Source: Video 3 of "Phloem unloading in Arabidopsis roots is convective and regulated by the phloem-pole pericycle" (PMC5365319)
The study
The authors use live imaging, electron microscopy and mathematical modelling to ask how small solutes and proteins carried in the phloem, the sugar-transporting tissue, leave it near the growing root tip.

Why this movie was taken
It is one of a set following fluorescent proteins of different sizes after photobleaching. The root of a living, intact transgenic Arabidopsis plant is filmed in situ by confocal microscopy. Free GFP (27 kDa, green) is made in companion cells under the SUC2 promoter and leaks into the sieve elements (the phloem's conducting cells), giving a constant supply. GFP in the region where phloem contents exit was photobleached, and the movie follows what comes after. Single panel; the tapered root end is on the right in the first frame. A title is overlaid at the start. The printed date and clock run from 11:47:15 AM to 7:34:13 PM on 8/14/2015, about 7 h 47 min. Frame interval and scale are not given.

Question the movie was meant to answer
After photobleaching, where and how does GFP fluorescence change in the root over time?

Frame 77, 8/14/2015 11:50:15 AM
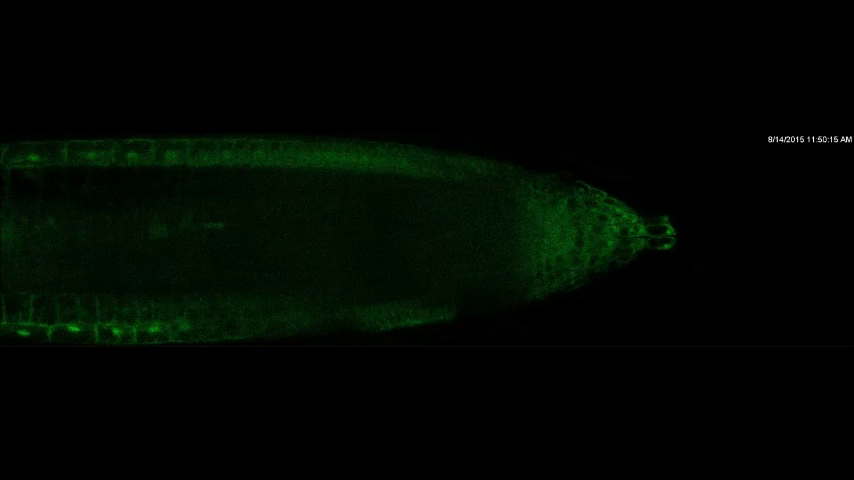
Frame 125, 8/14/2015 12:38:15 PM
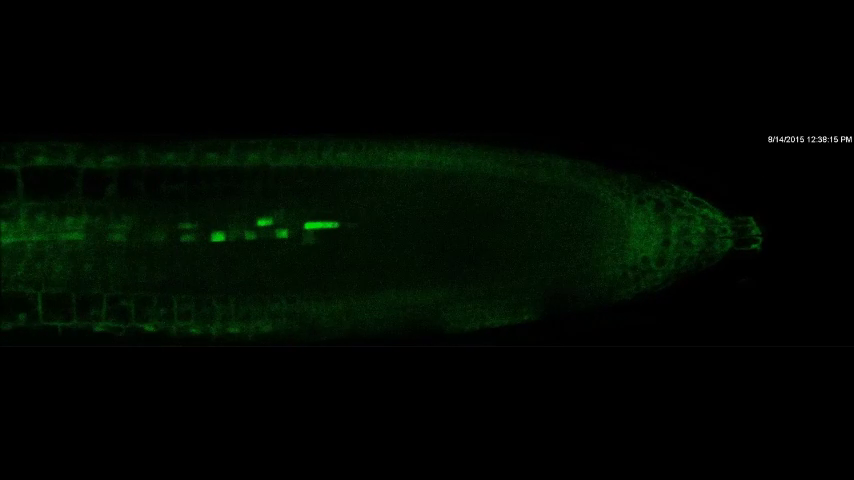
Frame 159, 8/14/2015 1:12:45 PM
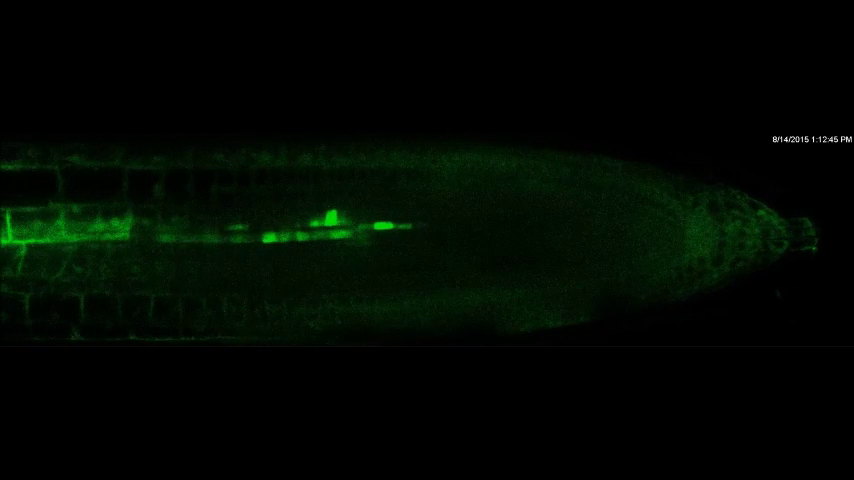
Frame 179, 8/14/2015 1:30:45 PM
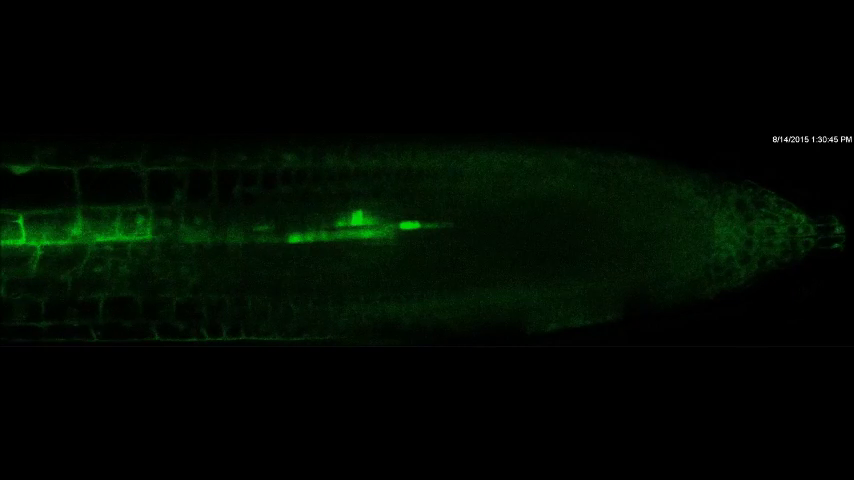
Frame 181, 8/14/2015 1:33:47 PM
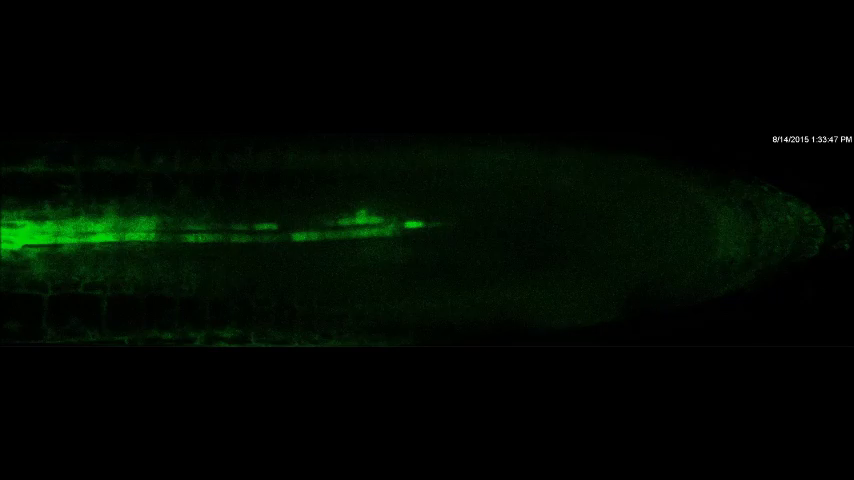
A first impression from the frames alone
GFP steps one cell forward while the cell behind empties, like a passed bolus. The brightest signal shifts one cell tipward just after 12:00 and again at about 12:45. After the second step the previous cell drops below half its brightness. A cell joined to a steady GFP supply should stay bright when the next one opens. The loss may mean that a cell's contents are flushed forward when its end wall opens, or that the rear cell clears its cytoplasm as it becomes a mature sieve element, or that it leaves the focal plane. The first two would show sieve-element maturation at single-cell resolution.

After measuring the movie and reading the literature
GFP cell front advances, cell behind dims
At the front end of a root's sugar-conducting cell file, the cell just behind the brightest one really does lose green protein, but in only one of six sharp losses did the protein clearly seem to be passed to the next cell.

New sieve elements join the root phloem one at a time. The first reader saw the brightest GFP signal move one cell tipward twice and the cell behind go dim. That is in the pixels, but 'passed bolus' fits only one event.

Against it first: the two rear cells, A and B, show six sharp losses, and only one has a clear matching jump in the next cell. A's loss at 12:20 has no clear recipient, and B's loss at 12:53 is shared in part by a side cell, N3. The tests that would settle it, a z-stack, a nuclear marker and unsaturated intensities, cannot be run on this file, and this is one root.

What is seen: with the tissue registered, cell walls stay fixed while brightness moves. Between 12:00:45 and 12:05:15 A loses 43% and B rises 2.5-fold, while their sum climbs smoothly, as if A's contents joined an ongoing supply into B. From 12:45 the next cell, C, takes over and B falls in stairs to 45% of its peak over about 27 minutes. C is clipped, so its gain cannot be matched; its unclipped edge rises 28% at B's first fall, with drift as a confound. The march then stops: D fills only partly and C stays the lone bright cell past 5 PM.

The losses are concentrated in A and B: 73 of 75 block falls above 25%, over shifted, overlapping grids, and 92 of 100 above 20%. The outer tissue is flat at both steps and the file does not broaden at either. General bleaching or defocus is therefore unlikely; one cell tilting out of plane is not excluded.

Some losses coincide with side cells lighting up, L at 12:38 and V at 12:50, so contents may leave sideways. Clearing of the maturing cell's cytoplasm is the strongest rival: reviews describe 10-minute enucleation and cytosol dilution, and Figure 4B shows a mature element with a clear lumen.

Elsewhere: no other movie shows the forward step. Video 4 shows an upstream file emptying while terminal cells stay bright. In Figure 1 and Video 1, cells behind the terminal element stay filled with a small dye.

The source paper reports pore opening at the terminal element and batch release of GFP into single pericycle cells, and expects joined elements to unload their dense contents. Figure 5 shows these cells; the passages read do not mention axial transfer or rear-cell dimming. What is left as new is one well-timed forward exchange and a set of rear-cell losses whose cause is untested.

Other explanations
1. Cytoplasm clearing or dilution in the maturing rear cell without forward transfer (28%). For: 5 of 6 losses unmatched, B's stepped loss, enucleation in about 10 min then cytosol dilution, clear lumen in Figure 4B. Against: B's jump at step 1.
2. Rear cell leaves the focal plane (14%). For: one plane, about 1 px drift, A reaches background at 12:38, B and N3 dim together at 12:53. Against: no broadening at step 1 or 2, other cells rise, outer tissue flat.
3. The axial cells are pericycle or companion cells filled independently (8%); the Figure 5B arrow on this cell may mean that. Against: narrow file, end-to-end order.
4. Bleaching, exposure or saturation as the cause of the loss: rejected, since other cells rise in the same intervals. Saturation does hide gains in B and C.

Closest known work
PMC5365319 (opened, passages), the nearest: same pore opening at PSE zero and batch release of GFP into single cells. Left as new: timed loss from the cell just behind the terminal one, once with a forward jump.
PMC10489895 (opened, passages; review citing Furuta 2014): enucleation in about 10 min, cytosol dilution; no tracer transfer in the passages.
PMC6409547 (opened, passages; review): pores open around or just after enucleation; no single-cell tracer loss in the passages.
PMC8879574 (opened, passages): SUC2::GFP unloading as regional ratios.
Furuta 2014, Stadler 2005 and Paultre 2016 not opened; known only through these texts.

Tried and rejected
First crop missed the file and was redone. Mass balance at step 2 fails through clipping; flank rows help only in part because of drift. My first block survey missed A's loss at 12:20; the shifted grids found it. My first report's claim that losses match gains in general, and that A does not broaden, was withdrawn after a check. The Video 1 trace slipped off the file. Regular stepping rejected: two steps, then none for over 4 h. Changes of focus or settings at 1:33 and 5:08 lie outside both steps.

